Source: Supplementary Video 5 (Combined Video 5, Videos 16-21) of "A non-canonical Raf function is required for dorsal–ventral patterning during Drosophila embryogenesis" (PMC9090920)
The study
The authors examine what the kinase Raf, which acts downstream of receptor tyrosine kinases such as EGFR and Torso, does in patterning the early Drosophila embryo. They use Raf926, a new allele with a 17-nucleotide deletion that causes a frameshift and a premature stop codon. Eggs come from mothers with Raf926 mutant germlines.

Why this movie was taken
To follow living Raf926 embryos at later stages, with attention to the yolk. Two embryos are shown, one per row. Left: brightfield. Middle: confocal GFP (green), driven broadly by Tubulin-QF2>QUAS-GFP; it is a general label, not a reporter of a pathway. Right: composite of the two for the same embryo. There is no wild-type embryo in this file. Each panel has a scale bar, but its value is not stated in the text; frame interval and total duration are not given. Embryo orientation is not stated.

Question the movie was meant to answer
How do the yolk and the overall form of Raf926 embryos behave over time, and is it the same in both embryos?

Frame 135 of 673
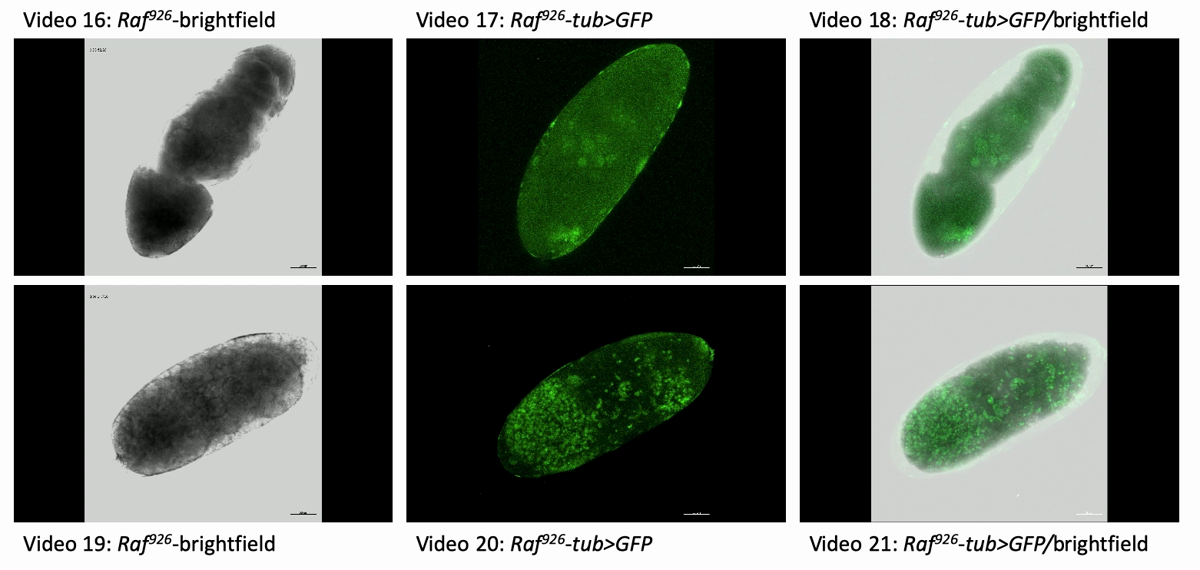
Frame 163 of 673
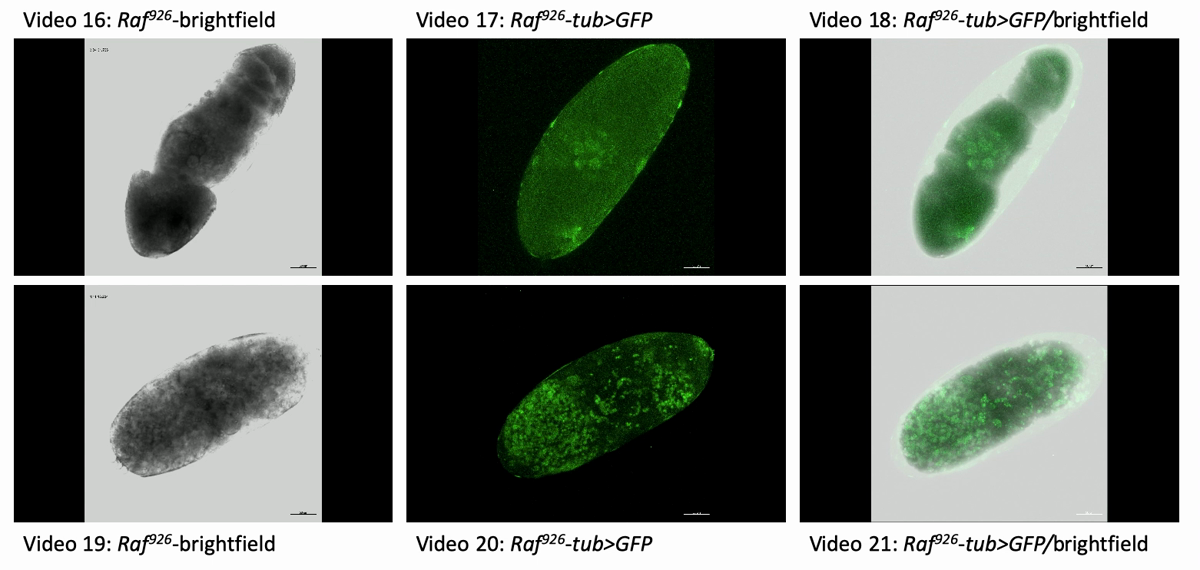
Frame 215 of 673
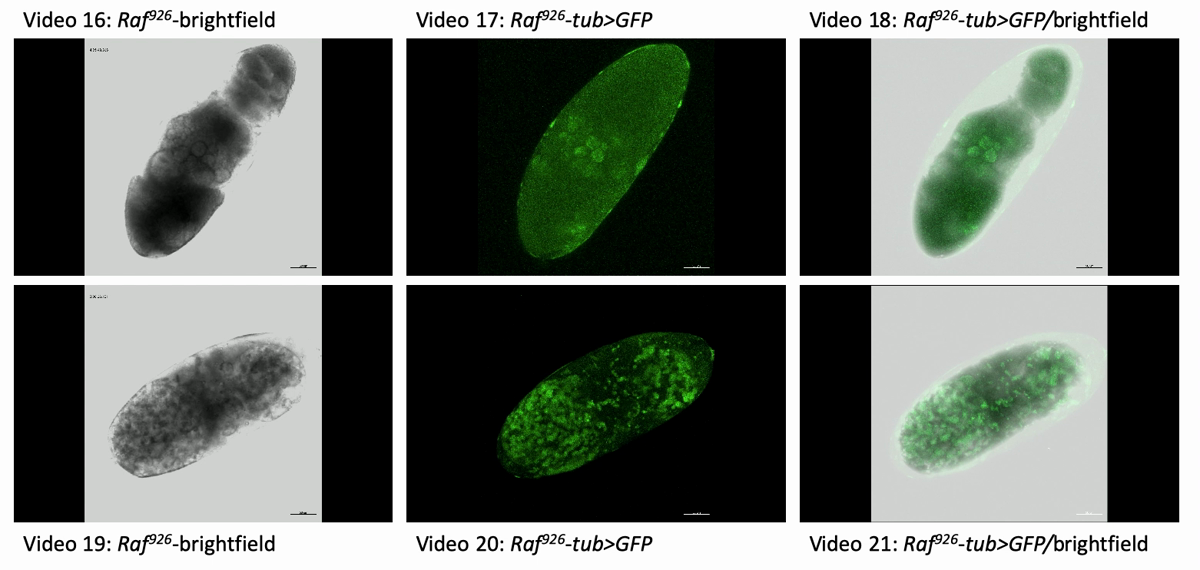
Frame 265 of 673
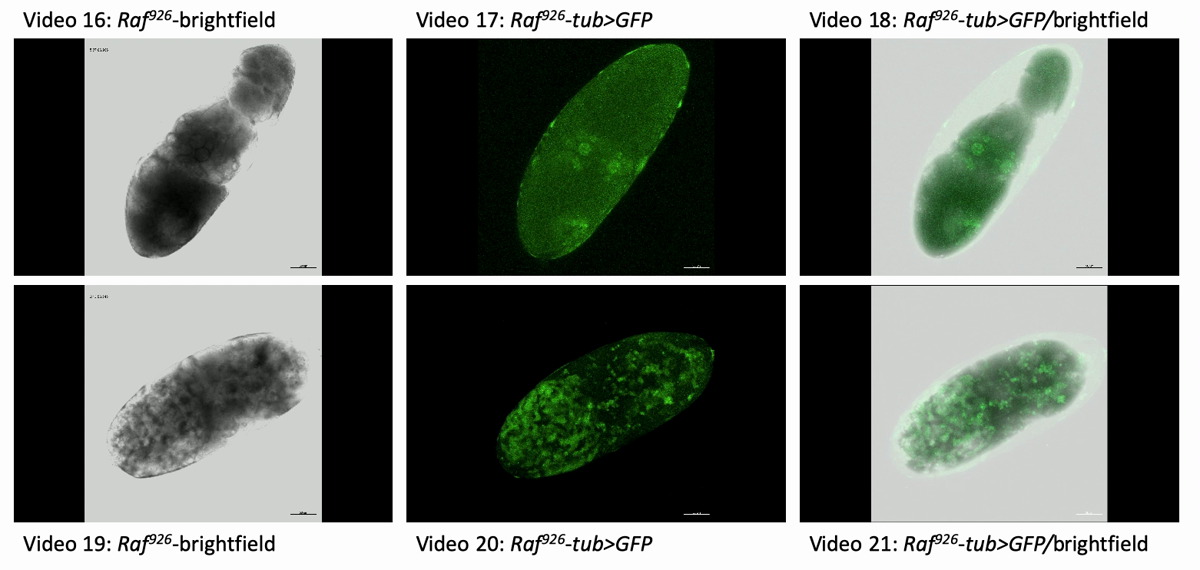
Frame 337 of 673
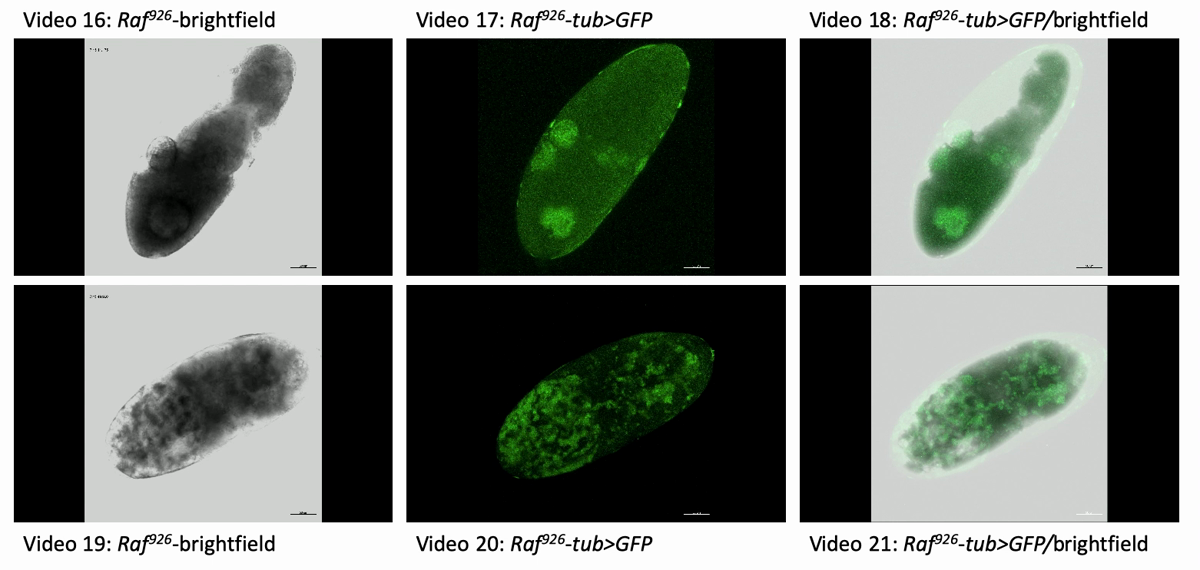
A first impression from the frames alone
The dense end resembles an epithelial cap with a free edge, leaving the middle uncovered. Seen: the end mass keeps a smooth outline and sharp shoulders like a helmet, while the middle has a fuzzy surface and sheds round bodies just beyond the rim. The rim lasts many hours, then disappears between frames 448 and 459. Inference: the body wall may have torn around the circumference and retracted toward the pole, with a contractile free edge holding yolk behind it, instead of an intact tube constricting. Established: Raf signalling downstream of EGFR helps maintain embryonic epidermis. The notes raise wall failure but not a persistent free edge, which would explain why extrusion begins here.

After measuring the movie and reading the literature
Mutant fly embryo pinches into a rimmed cap
In one fly embryo from a mother lacking working Raf, one end forms a compact cap with a sharp rim beside a ragged middle. The rim mostly spreads towards the middle and does not pull back, and similar breakdown of the body wall is already known in related mutants.

The deciding tests, junction and myosin imaging or recoil at the rim, are not available, so the mechanism stays open.

Embryos from mothers lacking Raf make no ventral furrow, fold into rings and end as sacs. The first reader saw one end of the upper embryo become a helmet with a rim, and proposed that the body wall tore around its circumference and retracted behind a contractile edge.

The rim exists, in 1 of the 2 embryos here. At frame 135 the right outline steps out by 21 pixels over 6 pixels of axis, and a clear step persists to about frame 265. Free spheres lie outside the outline by frame 337, but round bodies also form inside the middle and in or over the cap, so they do not arise only beyond the rim. The right shoulder moves from 90 to 102 pixels from the pole by frame 265: spreading, not retraction. Against this, the left shoulder moves 7 pixels poleward by frame 193 and is then lost.

The sudden origin at frame 135 reflects held display images. In the composite, the waist narrows in steps, from 0.92 to 0.74 of lobe width between frames 99 and 117, then refills. Pinching explains this more simply than tearing.

The GFP panel shows only haze and cannot say whether tissue covers the middle. In Video 2 a compact sheet ends at a sharp rim with separate round bodies past it; brightness falls from 98 to 33 across the rim at frame 541. That rim moves about 104 micrometres toward its own pole, which favours retraction and opposes my reading of the main movie. A displacement test could not tell this from rotation. Whether the bodies are cells or yolk spheres is unknown. A rim beside disordered tissue is seen in 2 of 7 Raf926 embryos, with bodies resolved in 1, and in 0 of 4 wild-type embryos; several movies end early.

The paper reports three sacs, tissue death and yolk ejection. Its electron micrographs show a sharp-shouldered sac with an unbroken neck, and another beside a lumpy region. The nearest published case is close: in EGFR mutants rounded cells appear on the surface and the head ectoderm collapses while the thorax stays epithelial, with grooves and detachment from the egg membrane promoting it, and a loss of contractility is proposed. That makes an intact cap beside failing tissue expected, and a contractile edge less likely.

My reading is a sac formed by pinching, followed by regional breakdown of a known kind. The cap is seen; the breakdown of cells is inferred; its cause is untested.

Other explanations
(1) Circumferential tear with a contractile edge retracting to the pole (about 10%). For: sharp shoulder, ragged middle, later free spheres; small poleward move of the left shoulder; in Video 2 the detected rim shifts from column 413 to 305, about 104 um, between stamps 00:00:00 and 00:04:47, though it jumps between features on the way (for example 407, 357, 404 at frames 461-476). Against: right rim moves the other way; no tear or recoil seen; SEM G'' is unbroken; EGFR mutants are discussed as having lost contractility. Rotation as the cause in Video 2 was tested by displacement correlation: the pole and egg outline stay put, but the tissue estimates are erratic and near zero, so rotation is neither shown nor excluded.
(2) Intact epithelium throughout; the ragged look is bumpy cells, focus, and yolk under thin tissue (about 18%). For: SEM G'', cuticle covered by hair (Fig 1D). Against: spheres outside the outline by 337-447, reported yolk ejection.
(3) General death or imaging damage (about 12%). For: late breakdown in both embryos; no undamaged control in this file. Against: folds and sacs also appear in fixed SEM embryos.

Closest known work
PMC10108703 (opened) is nearest: in EGFR mutants rounded cells appear on the apical side, the head ectoderm loses epithelial connections and collapses while the thoracic ectoderm keeps its epithelial state; groove formation, clustered apoptosis and detachment from the vitelline membrane sensitise or trigger it. Same: loss of the same pathway, intact tissue beside disintegrating tissue, folding first. Differs: EGFR mutants rather than maternal Raf; head and ventral body wall, rather than a pinched sac; the passages read show no yolk spheres escaping at a rim. PMC9090920 (source, opened): sacs, tissue death and yolk ejection in these embryos; no rim. PMC6231689 (opened): EGFR signalling keeps hid low and epidermal cells alive; predicts death, not a cap. What is left as new: only the position and movement of the rim in a maternal Raf mutant, in 1-2 embryos.

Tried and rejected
GFP panel as a test of tissue cover: rejected, haze fills the egg outline. First waist tracker hit its search limit after frame 193; those values dropped. The second tracker hits its limit (113 px) late, so late waist positions are dropped too. Matching composite to brightfield by overlap: low, ambiguous scores; a lead of the composite is a visual impression, with its narrowest waist at 117 against 135 in brightfield. Blob sizing in Video 2 returned the detector minimum; no diameter claimed. Displacement correlation for rotation in Video 2: inconclusive, without a positive control. Scale and clock of main movie: unreadable. Dorsal-GFP Video 10 loses its middle late, but focus could explain it; not counted.

